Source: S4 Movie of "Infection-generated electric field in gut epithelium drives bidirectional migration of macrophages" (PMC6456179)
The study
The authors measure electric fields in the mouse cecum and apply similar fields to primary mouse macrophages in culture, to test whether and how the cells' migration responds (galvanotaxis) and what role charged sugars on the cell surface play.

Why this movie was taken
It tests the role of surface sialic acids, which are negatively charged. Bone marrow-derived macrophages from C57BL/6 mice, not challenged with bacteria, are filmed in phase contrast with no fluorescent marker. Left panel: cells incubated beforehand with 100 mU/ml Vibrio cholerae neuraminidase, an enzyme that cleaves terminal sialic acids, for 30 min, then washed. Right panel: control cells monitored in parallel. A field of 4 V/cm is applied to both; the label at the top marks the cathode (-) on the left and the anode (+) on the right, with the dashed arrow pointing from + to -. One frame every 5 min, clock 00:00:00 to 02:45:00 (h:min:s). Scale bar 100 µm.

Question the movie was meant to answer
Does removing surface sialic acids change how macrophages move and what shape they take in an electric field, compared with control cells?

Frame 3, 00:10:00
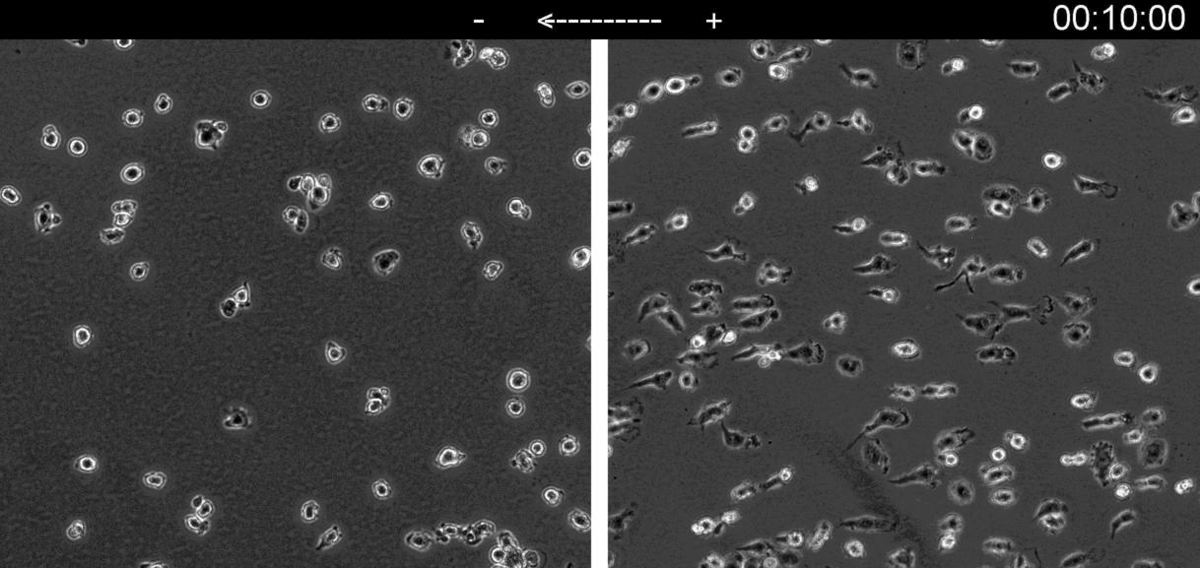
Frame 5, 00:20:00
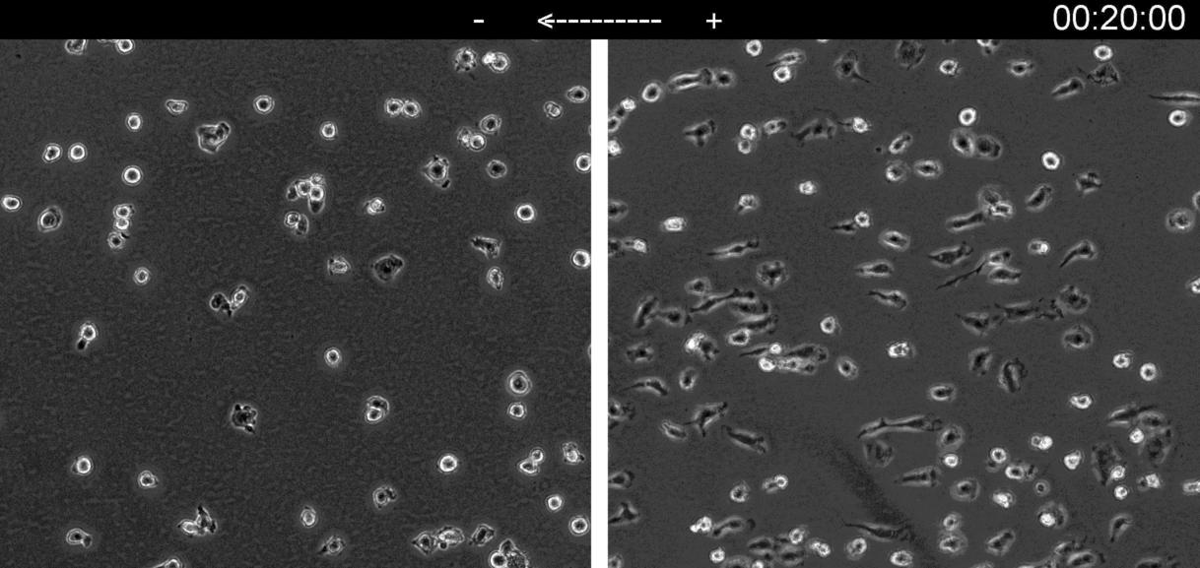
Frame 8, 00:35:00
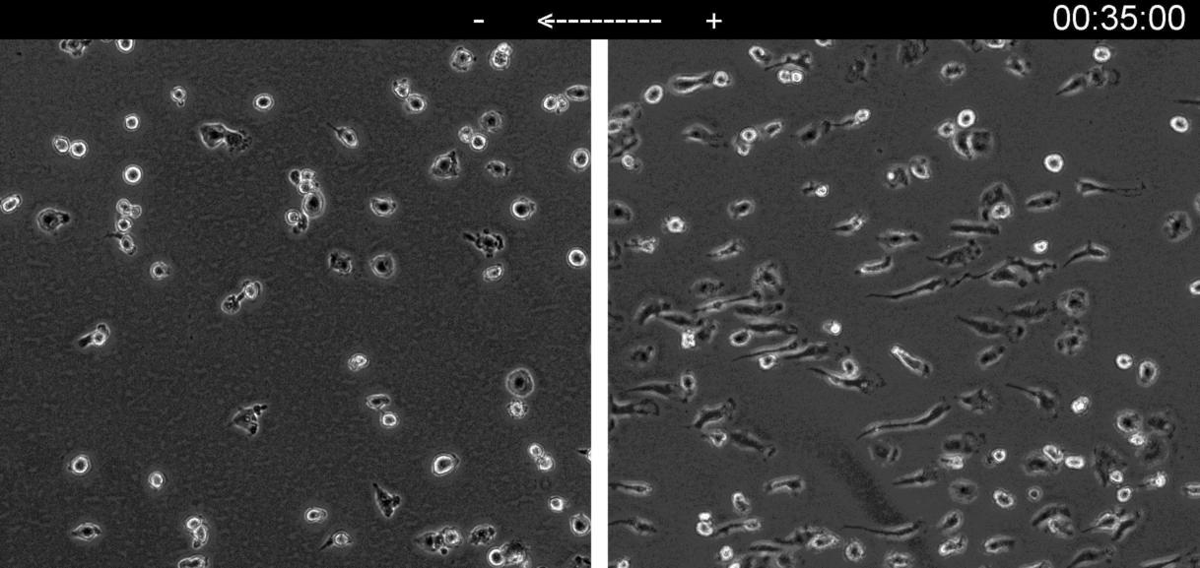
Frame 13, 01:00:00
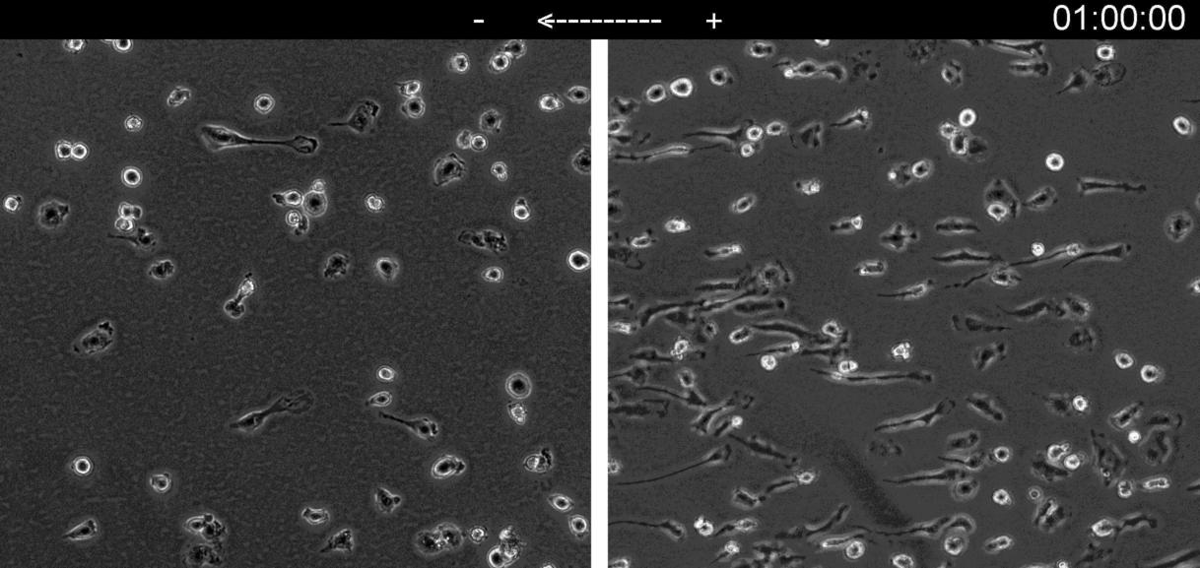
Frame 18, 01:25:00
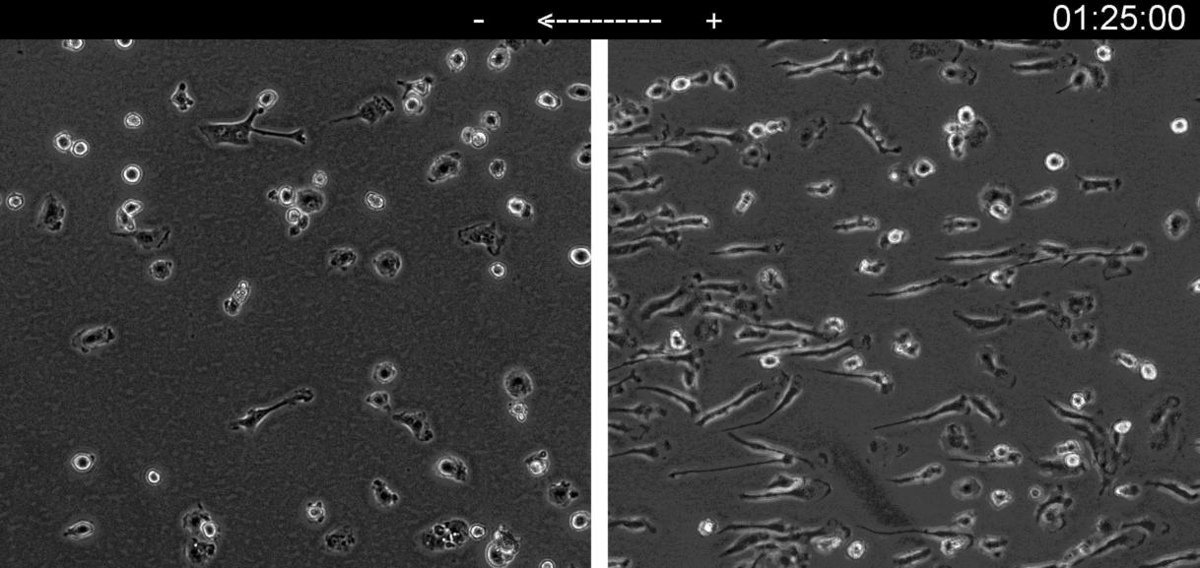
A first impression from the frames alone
Treated macrophages mostly fail to polarise or travel, while controls stretch into long anode-led cells. Seen: by frames 18-34 most control cells are long, lie along the field axis, and have broad ends toward the anode and thin tails toward the cathode. Most treated cells stay compact near where they started. Known: sialic acids carry negative surface charge, so they are candidates for coupling to the field. Inference: their loss suppresses the whole programme of spreading, elongation and persistence, not just its direction. The treated cells are therefore not vigorous crawlers moving at random, and a steering defect alone would be a poor description of them.

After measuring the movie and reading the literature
Sugar-stripped macrophages drift to the anode, then stall
In one filmed field, macrophages stripped of surface sialic acid ended up short and nearly stationary in an electric field while untreated cells became long and kept moving, but about half of the treated cells first shifted toward the positive pole, a phase that misplaced frames in the published movie help to hide.

First, what cannot be tested here: the movie has one field per condition and no field-off, inactive-enzyme, viability or adhesion arm. Cause and mechanism are therefore untested, and nothing below extends beyond this one field.

Macrophages in this assay normally crawl to the anode with a broad front and a trailing tail. The first reader said that neuraminidase-treated cells mostly fail to polarise or travel, and inferred that the whole programme of spreading, elongation and persistence is suppressed.

The end state is real. Alignment with the field rises from 0.20 to 0.48 in controls and from 0.02 to 0.13 in treated cells. From frame 9 to 34, 7 of 41 treated seeds went more than 5 um to the anode and 10 of 41 to the cathode, while in frames 26-34 controls split 27 to 5 of 41. Late treated cells are not vigorous crawlers: 17% of steps exceed 2.5 um, against 53% in control.

The start is different. In frames 2-9, 23 of 45 treated seeds moved anodally and 2 cathodally, much like control (27 and 7 of 68). So 'near where they started' is wrong for about half of them. Two results temper this. Controls also pause in frames 9-17 (17 vs 20 of 70), so the treated peculiarity is failing to resume, not pausing. And the early shift could be a passive transient: some movers stay round, although neighbours move unevenly. Intact field sensing is not shown either, since only 0.36 of elongated treated objects finally lie near the axis.

The movie obscures the early phase. Treated frame 24 is an exact copy of frame 9, frame 1 is the same image with a scale bar, and frame 7 copies frame 4; control frames 1 and 2 are identical. Comparing the first and last treated images hides the early movement.

The paper already reports the core result: 71% of treated cells fail to polarise and anodal migration is lost. Its Methods exclude unresponsive treated cells by speed, so the directedness plot understates immobility. I found no speed or time course for treated cells in what I read.

Mechanism is open. Desialylation increases integrin beta2 adhesion in neutrophils, but sialidase activity also supports neutrophil transmigration. Low-pH cells lack the early phase. Slow attachment, toxicity or batch remain possible.

The finding as written is mostly in the source paper. The time course is a weak new lead; the deciding test is an unedited series with field-off and inactive-enzyme arms.

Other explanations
1. No response from the start. Against: 23 vs 2 of 45 early seeds. For: 18 of 44 moved <3 um in x (0.41). As a description of the whole population 0.15.
2. Early motion is passive (flow drag or electrophoresis of loosely held cells). For: some movers stay round; controls show it too, and both panels pause near the same time, as a shared physical transient would. Against: uneven between neighbours (correlation 0.15); dim half 21.1 vs bright half 9.9 um/h, difference untested. No field-off record exists here. 0.4.
3. Stage drift. At most 1 px in x, measured over neighbouring frames; the 6 to 8 gap was not measured. Residual mean y motion of up to 8.9 um/h shows that drift correction is imperfect in y. <0.05 for x.
4. Batch, slow attachment or toxicity instead of sialic acid loss. For: treated cells are sparser and rounder in their first real image; no inactive-enzyme arm. Against low density alone: sparse pH 7.4 cells in S5 elongate and move. 0.3.
5. Frames out of order. Neighbour correlations support the order of the distinct images, but three proven misplacements lower trust. 0.07.

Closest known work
Nearest, opened: PMC6456179, the source. Same cells and movie; reports failed polarity and lost anodal migration. Left as new: only the time course (early anodal shift, then no resumption) and the movie's repeated frames.
PMC13022655 (opened, passages): neuraminidase increases integrin beta2 adhesion of neutrophils; no field, no macrophages.
PMC10077474 (opened, passages): sialidase activity needed for neutrophil transepithelial migration, which points the opposite way; no field.
PMC4761929 (opened, passages): glioma galvanotaxis; electrophoretic redistribution as a possible mechanism.
PMC4603535 (abstract only): KCNJ15 knockdown abolishes galvanotaxis with basal motility intact.
Searches in checks gave no title or opening describing this time course; that covers openly licensed papers only.

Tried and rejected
Measurements that went against my reading: (a) 60-min tracks gave similar net displacement for treated and control from frame 2 (8.2 vs 7.7 um) and a modest gap later (3.6 vs 6.5 um). I set them aside because the tracker loses elongating control cells and sticks to round ones, but that is also a bias of the shorter windows. (b) Controls pause too in frames 9-17, -0.8 um/h mean or 4.5 by steps. (c) Few elongated treated objects lie along the axis (0.36). (d) S5 low-pH cells show no early phase (-0.1 um/h, then 4.2, 4.2, 7.5). (e) Controls are already aligned 0.20 at their first image, so the panels did not start alike.
Rejected: stage drift in x as the cause; late control aspect ratio as a firm number (merging); S3 for motion, since it opens with repeated frames.

